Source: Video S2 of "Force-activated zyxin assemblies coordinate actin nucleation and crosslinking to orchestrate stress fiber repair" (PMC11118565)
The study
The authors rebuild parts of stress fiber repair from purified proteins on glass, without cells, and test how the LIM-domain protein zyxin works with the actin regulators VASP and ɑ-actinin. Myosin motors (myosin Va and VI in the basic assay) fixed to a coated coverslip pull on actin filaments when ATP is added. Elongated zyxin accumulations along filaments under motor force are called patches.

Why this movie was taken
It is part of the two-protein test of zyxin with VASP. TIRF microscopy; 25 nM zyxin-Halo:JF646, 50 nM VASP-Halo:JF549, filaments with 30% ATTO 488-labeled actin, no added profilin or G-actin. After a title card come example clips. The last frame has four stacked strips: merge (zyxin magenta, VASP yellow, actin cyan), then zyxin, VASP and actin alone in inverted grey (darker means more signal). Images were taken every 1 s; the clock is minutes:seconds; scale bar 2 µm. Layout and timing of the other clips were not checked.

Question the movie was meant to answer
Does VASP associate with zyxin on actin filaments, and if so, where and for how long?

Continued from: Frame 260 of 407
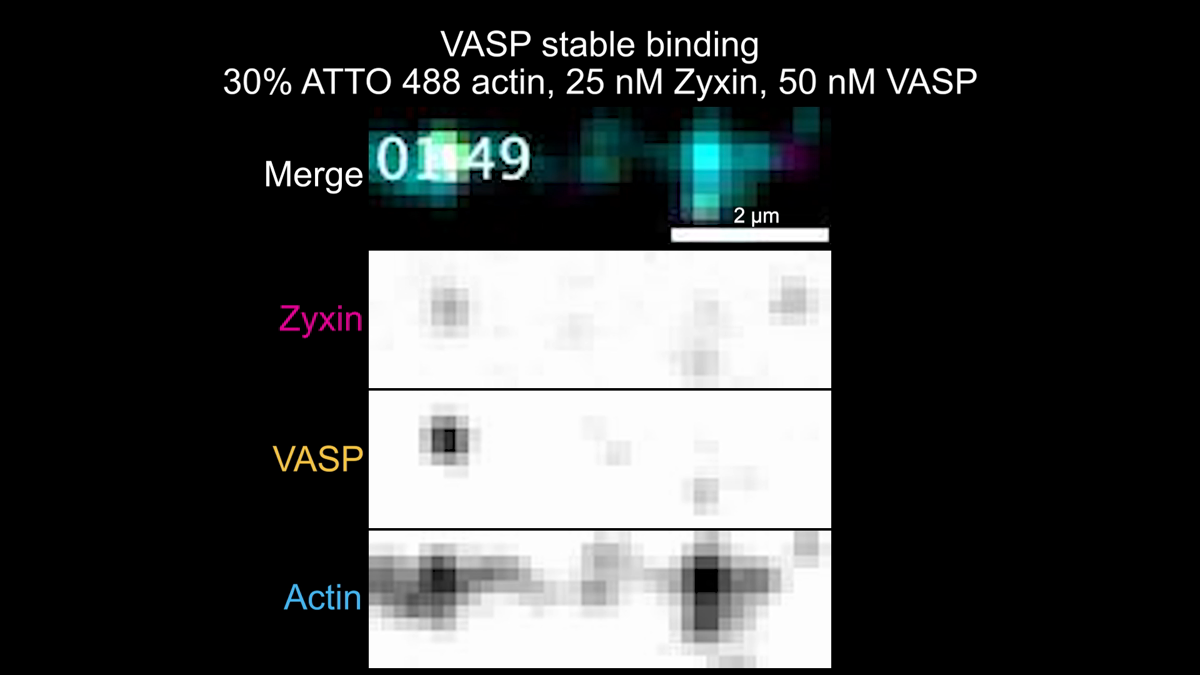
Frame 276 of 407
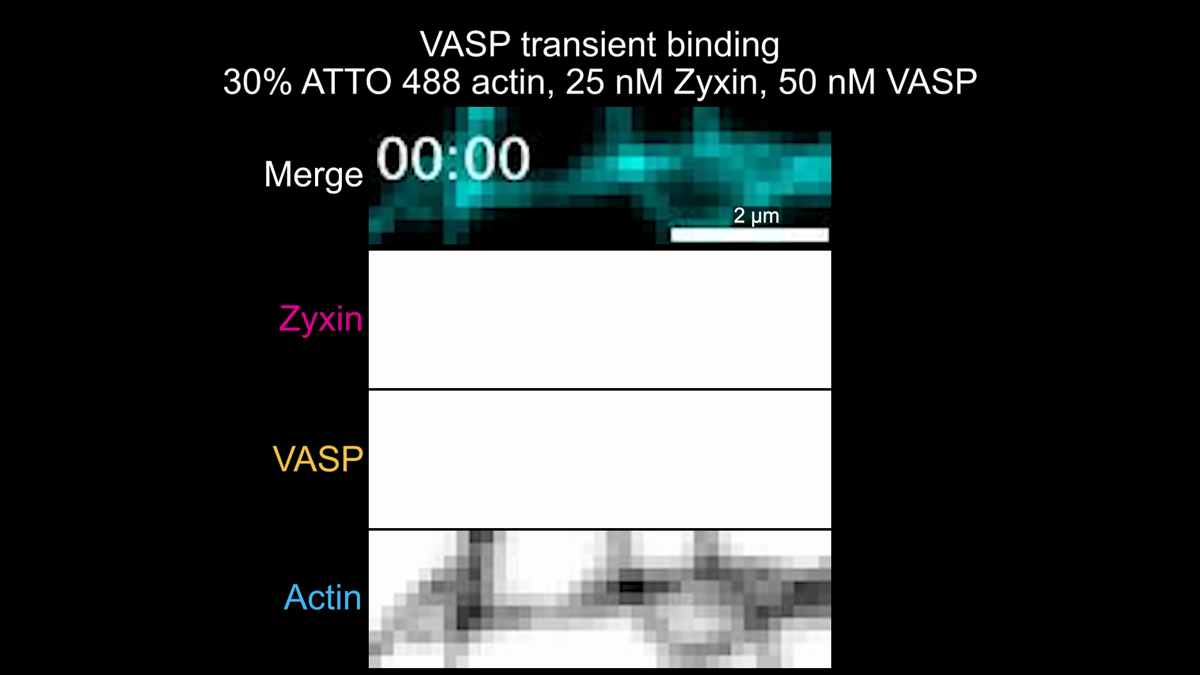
A new example begins with an intact actin network and no detectable zyxin or VASP anywhere on it. The clock has restarted at 00:00, so these whole filaments are not regrowth of the broken actin seen at 01:49. Filaments cross at a left junction, run as a single fainter strand to a dense central junction, and enclose a small loop beyond it. Even the densest overlaps hold neither protein, a cleaner version of the previous clip's bare start, though the display contrast could hide weak binding. Actin density alone therefore gathers neither protein, as expected if the motors have not yet strained these filaments enough to expose zyxin's sites.

The label "transient binding" predicts brief VASP visits. Protein concentrations are unchanged, so a shorter stay would probably reflect local conditions, such as a smaller zyxin patch or earlier filament failure. The key test is whether VASP leaves while zyxin remains, implying reversible unbinding, or both vanish together, implying loss of the patch itself.

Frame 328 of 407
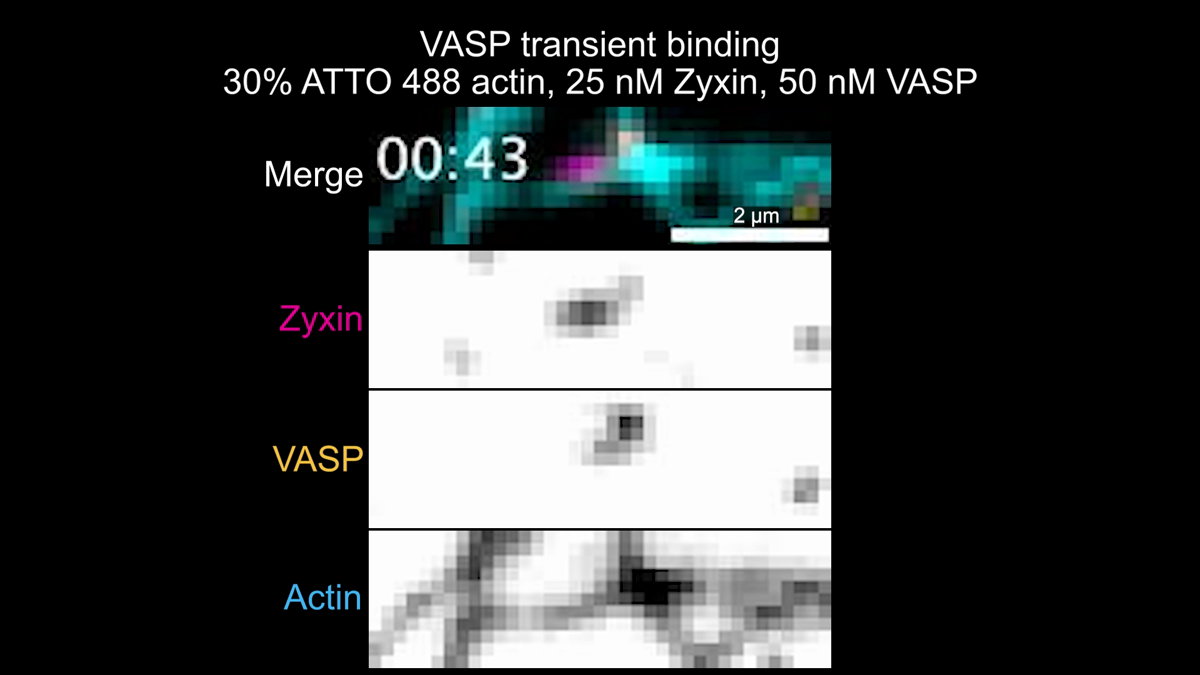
VASP comes and goes here while its zyxin patch persists, so it can unbind without losing the platform. Zyxin first shows at about 00:05 on the thin strand beside the central junction and holds there. VASP visits in short bursts: 00:07, 00:09, 00:16 to 00:17, 00:22, strongly at 00:24 to 00:25, and 00:37 to 00:40. Each lasts about one to four seconds, with little or none for seconds between, even when zyxin is strong at 00:10 to 00:14. The strand stays continuous, so filament failure does not explain these losses. Reversible EVH1 binding to zyxin fits, with rebinding from solution.

VASP's early arrival on modest zyxin weakens my earlier idea that a large zyxin cluster must build first. Zyxin amount also fails to set how much VASP stays.

A second patch shows the other exit. Zyxin gathers on the filament above the left junction from 00:09 and grows; VASP joins weakly at 00:16 and strongly at 00:18, and both vanish at 00:19 with no visible actin break. Zyxin there again precedes VASP by several seconds.

By 00:43 zyxin reaches weakly onto the filament above the central junction, and VASP is strongest there, so it probably binds actin there as well as zyxin. At the far right, VASP also gathers beside a small zyxin spot seen on and off since 00:29, slightly offset from it.

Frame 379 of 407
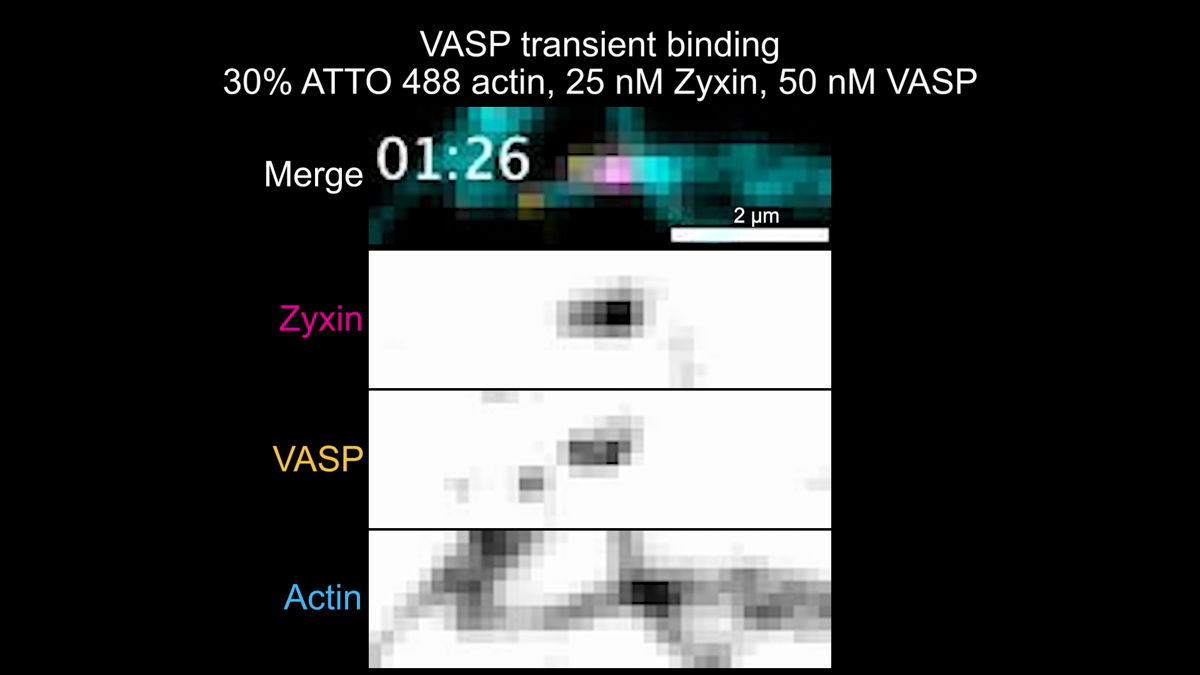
VASP changes from brief visits to lasting occupancy as the zyxin patch matures in place. VASP is almost absent at 00:48, then both proteins rise together at 00:49; zyxin stays dense beside the central junction through 01:19, and VASP is present in every second from then on. It still keeps shifting. VASP weakens at 00:56 to 00:57 while zyxin stays strong, returns on the far end by 01:04, spans the patch at about 01:10, dips at 01:17 and concentrates on the junction side by 01:19. These shifts fit repeated unbinding and rebinding among many zyxin sites, though sliding is possible and display saturation may hide zyxin changes. "Transient" therefore now describes local occupancy more than complete loss, and more zyxin may help keep VASP here.

By 01:26 both proteins are weaker than at 01:10. The strand remains continuous beneath the patch, but its contact with the left junction starts to thin from about 01:18.

At the left junction, VASP flashes repeatedly over faint, fluctuating zyxin, brightest at 00:53 and last at 01:05, for one to a few seconds each time. Such returns to one spot suggest a small binding site, with direct actin binding or a few zyxin molecules holding it. At the far right, VASP is strongest around 00:57, outlasts the zyxin beside it, which fades by about 01:06, and is gone by 01:12.

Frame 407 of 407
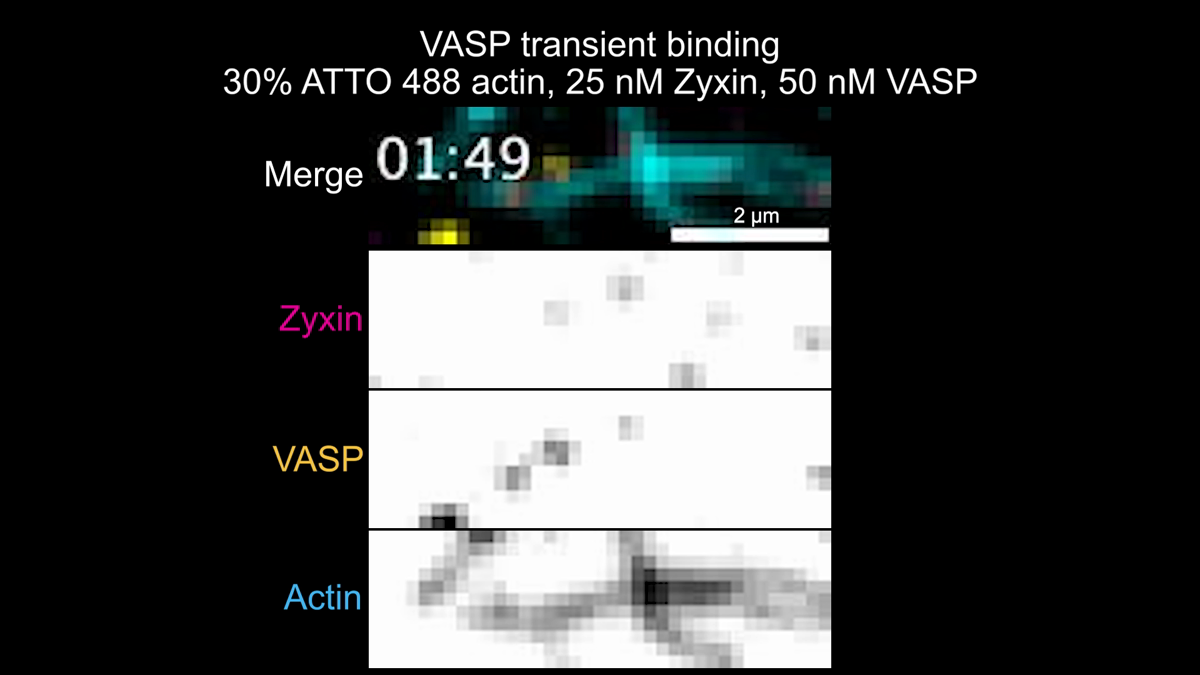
Zyxin and VASP leave the central patch together: both fall by about half at 01:43 and are gone at 01:44, ending a zyxin patch that had lasted almost 100 s. Such rapid, collective loss fits sudden strain relief. The strand stays continuous beneath the patch, and its far end shows no clear recoil as the patch goes. That end had been parting from the left junction well before: the contact is pale by about 01:32 and separated by 01:38. The patch thus outlived that release by several seconds, so it is at best a delayed cause. An unresolved break in one bundled filament or loss of motor grip is also possible. Actin persists, so general bleaching or focus loss is unlikely.

Before this, both proteins rebound strongly by 01:30, so the weakening at 01:26 was temporary. VASP then splits into two foci at 01:34, nearly disappears at 01:38 and strengthens again toward the far end by 01:42, over persistent zyxin; only the brief dimming of all signals at 01:36 is a focus loss. Exchange on the platform and loss of the platform are thus separate exits for VASP.

Small VASP spots remain on the strand with faint zyxin. A zyxin-free VASP spot at the right lasts from 01:30 to 01:34, and another appears off clear actin at 01:43 and again at 01:49, probably on glass.

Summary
In this cell-free system, zyxin gathers on actin filaments pulled by fixed myosins, probably at strained sites, and VASP joins many of the accumulations. VASP probably binds zyxin's proline-rich repeats, with some help from its own actin binding.

In the first clip (00:00–01:16), the actin network breaks into fragments. VASP builds on upper zyxin patches within the first seconds. Several patches then collapse within one second (00:03, 00:08, 00:16, 00:51), one after the actin beneath it had already opened a gap, and any VASP leaves with them or about a second later.

In the second, bare filaments gain zyxin from about 00:08. VASP jumps on at 00:38 and stays about 55 s. Zyxin collapses within a second at 01:33, VASP is gone at 01:34, and an actin gap appears, suggesting failure of a filament or of a zyxin bridge across it.

In the third, zyxin holds a patch from about 00:05. VASP first visits for one to four seconds at a time, then stays from 00:49 while shifting along the patch. Both are lost by 01:44, several seconds after the strand parts from the left junction. Actin density alone gathers neither protein, and strain is inferred, never measured.

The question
Yes, VASP associates with zyxin on filaments, but the movie answers only partly. In the first clip VASP overlaps a large zyxin patch in 88% of the per-second observations, against about 37% when the two images are displaced, so overlap exceeds chance, at very unequal levels. Frames 181–260 show zyxin first, VASP staying about 55 s along the patch, and both lost about a second apart. Frames 276–407 show visits of seconds, then about 54 s of continuous but shifting occupancy, on a patch that persists almost 100 s. The usual sites are zyxin patches beside junctions or along strands; VASP also makes spots with little or no zyxin. Dwell times describe local occupancy, not single molecules. Selected clips, without zyxin-free or unloaded controls for this pair, cannot establish direct recruitment, typical frequency or force dependence.

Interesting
1. VASP rearranges within a continuous zyxin patch (second clip, from 00:47; third clip, 00:51–01:42). VASP tetramers may exchange or slide among many zyxin sites. The shifts are clear; the mechanism is uncertain. Test with sparse single-molecule VASP, FRAP, and EVH1 or actin-binding mutants.

2. Zyxin leaves almost all at once, with VASP gone in the same second or the next (first clip, 00:03 and 00:16; frames 240–242; third clip, 00:19 and 01:44). Sudden strain relief, or rupture of a zyxin bridge over broken actin, could release the whole assembly; a companion movie shows a LIM-protein patch holding across an actin gap before it vanishes. I am confident of the rapid loss, but not of the lag, which sequential channel capture probably explains. Test with simultaneous imaging while an optical trap or filament cutting releases tension.

3. At the left crossing of the second clip, VASP without clear zyxin stays about 4 s (00:53–00:56), but VASP arriving with modest zyxin stays at least 42 s (01:07–01:49). A few zyxin contacts, perhaps with bridging of crossed filaments, may hold it. The difference is clear; one site cannot prove the cause, and adsorption to glass is possible. Test with VASP alone, monomeric VASP, and unloaded filament crossings.

